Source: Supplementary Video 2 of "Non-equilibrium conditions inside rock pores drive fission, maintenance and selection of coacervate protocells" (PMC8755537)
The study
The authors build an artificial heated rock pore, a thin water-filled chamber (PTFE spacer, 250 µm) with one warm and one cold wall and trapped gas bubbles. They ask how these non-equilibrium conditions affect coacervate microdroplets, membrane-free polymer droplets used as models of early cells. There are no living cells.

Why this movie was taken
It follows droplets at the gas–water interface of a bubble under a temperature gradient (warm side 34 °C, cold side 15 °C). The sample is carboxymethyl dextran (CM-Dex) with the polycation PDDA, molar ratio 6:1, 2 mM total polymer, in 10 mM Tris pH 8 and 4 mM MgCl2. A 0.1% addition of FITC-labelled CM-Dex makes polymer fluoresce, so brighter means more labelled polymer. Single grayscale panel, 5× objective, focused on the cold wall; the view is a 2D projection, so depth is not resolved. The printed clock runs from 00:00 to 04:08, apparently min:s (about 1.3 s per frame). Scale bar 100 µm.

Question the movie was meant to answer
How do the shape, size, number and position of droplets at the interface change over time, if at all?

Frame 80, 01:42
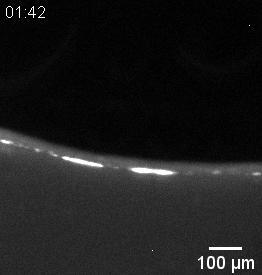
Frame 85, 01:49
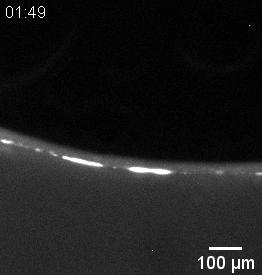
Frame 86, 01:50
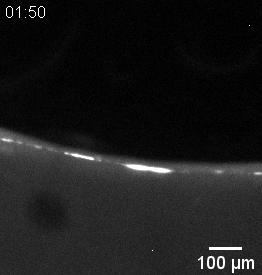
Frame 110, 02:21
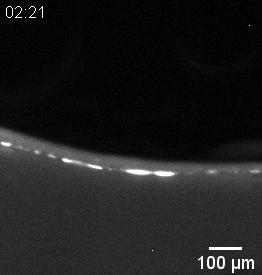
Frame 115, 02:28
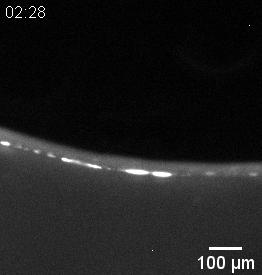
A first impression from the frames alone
The coacervate body necks in quiet spells and partly heals after some jumps, without shown rupture. Seen: a waist at 01:42 becomes a thin neck by 02:21. The neck refills around 02:30 after the largest jump, returns at 02:34, and thins to a dim strand by 03:29. It partly refills at 03:34 and thins again by 04:00. A small jump at 03:12 leaves it alone. From 03:00 the lobe centres stay about 80–85 µm apart, so the neck thins without clear stretching. Inference: surface tension drains polymer from the neck into the lobes, while meniscus displacement can push the lobes' polymer back together. This would make division of a membrane-free protocell a reversible, repeatedly reset process. It differs from simple tearing by flow.

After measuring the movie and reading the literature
Some water-edge jumps partly undo a droplet's division
A polymer droplet on a bubble's edge slowly pinches into two lobes, and 2 of the 6 sudden shifts of the water edge that came while it was pinched made the pinch partly fill in again; the paper's supplement marks the two halves as rejoining, by my timing just after the video ends.

What is missing first: depth is not resolved, the lobes are saturated, and no test of connection between lobes or of cause is possible from this movie. The result rests on one droplet and two events.

A coacervate body on the edge of a gas bubble narrows in its middle and becomes a two-lobed dumbbell. The reader said that the neck thins in quiet spells and partly heals after some jumps of the water edge. The pixels confirm it. Neck brightness relative to the lobes falls from 0.82 to 0.37 over frames 85-115, is 0.64 in frame 117 just after the largest jump, falls to 0.29 by frame 165 and rises to 0.43 at the jump at frame 166. These steps lie far outside 49 jump-free windows and survive three other background definitions, though their size varies. With a neck present, 2 of 6 jumps refill it; the jumps at 110, 149, 172 and 183 do not.

The proposed cause is not supported. At the largest jump the lobes move about 9 µm apart in projection as the neck fills. Narrowing of the meniscus band is not a sufficient cause either, because jumps 86 and 110 narrow it without refilling. The first thinning goes with growing lobe spacing, as in the paper's stretching account; the second proceeds at a steady 79-84 µm. A second body loses its waist at the largest jump but had begun to recover around frame 110.

I favour a real increase of polymer in the neck, at about 0.55. The main rival is viewing angle, since the body tilts by 16° at the largest jump. Against it, the neck differs at equal band width early and late, and in frame 166 it is brighter than the lobes' added tails. In the thinnest frames it is not, so whether the lobes ever separated cannot be said.

Figures 1 and 4a and the main text present one-way division. Supplementary Fig. 7, on the same droplet, marks 'Water precipitation' with 'Re-fusion' at 1762 s, which I infer is about 3-13 s after the movie ends. Reversal after a water drip is thus already printed, as a label; the partial refills before it are not described in what I opened. The other movies show no neck to test, and searches found no closer case. The finding is real but small, and chiefly qualifies a published division claim.

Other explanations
1. Projection or tilt: the jump turns the interface and hides an unchanged neck. For: body tilt goes from 5.6 to 21.5° and the band collapses at frame 116; band and neck move inversely in quiet spells (rho -0.92 to -0.97, but all monotone trends); Video 1 shows droplets at different heights overlapping. Against: ratio at equal band width depends on history; band of 12.5-13.5 px without a neck in frames 26-38; tilt at jump 166 changes only about 1.5-2.5°; jump 110 narrows the band without any neck change. About 0.3.
2. Full separation and re-coalescence instead of healing of an intact neck. For: thinnest necks equal tail overlap. Against: a bridge brighter than its surroundings is visible in frame 116. Cannot be excluded for the second refill; about 0.25, overlapping with the main reading.
3. Pure stretching by interfacial flow (the paper's account). For: first thinning. Against: second thinning at near-constant spacing. Insufficient alone.
4. Refocus, saturation or bleaching. Against: steps locked to jumps, lobes not wider at frame 117, survives four background choices. A refocusing part cannot be excluded. About 0.1.

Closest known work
PMC8755537 (opened, source; nearest): same droplet, and the authors already label its re-fusion with a water drip. Left as new: the partial neck refills inside the clip (2 of 6 jumps) and thinning at constant lobe spacing.
PMC11338219 (opened, passages): PDDA-ATP coacervates stop fusing when sheared in distilled or rain water; different set-up and opposite tendency, no neck healing in the passages read.
PMC4756681 (opened, passages): electric field gives reversible shape changes, fusion, ejection and recapture in coacervates; no gas-water interface.
Abstract only: PMC6906453 (lipid vesicle dumbbells dividing in thermal convection), PMC4980598 (oscillating flow speeds neck pinch-off), PMC12654066 (simulated copper films, repeated pinch-off and re-coalescence).

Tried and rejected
Lobes pushed together: against in projection at jump 116. Refill whenever the band narrows, or graded with narrowing (my own earlier idea): rejected, jumps 86 and 110 narrow it without refill. Band width alone setting the neck: rejected at matched width. Chance fluctuation: rejected, 49 windows. Background asymmetry at frame 116: steps survive three other backgrounds, the smallest being +0.11. 'Without rupture': not decidable. Frames before about 26: neck ratios unreliable, not used. Second body's later frames (119-120, 186-192): the measure picks up a tail satellite; between them, at the sampled frames 126-180, no waist is seen. Video 1 has many jumps and fusions but no dumbbell in the frames viewed; Videos 3 and 4 viewed as sampled frames only.

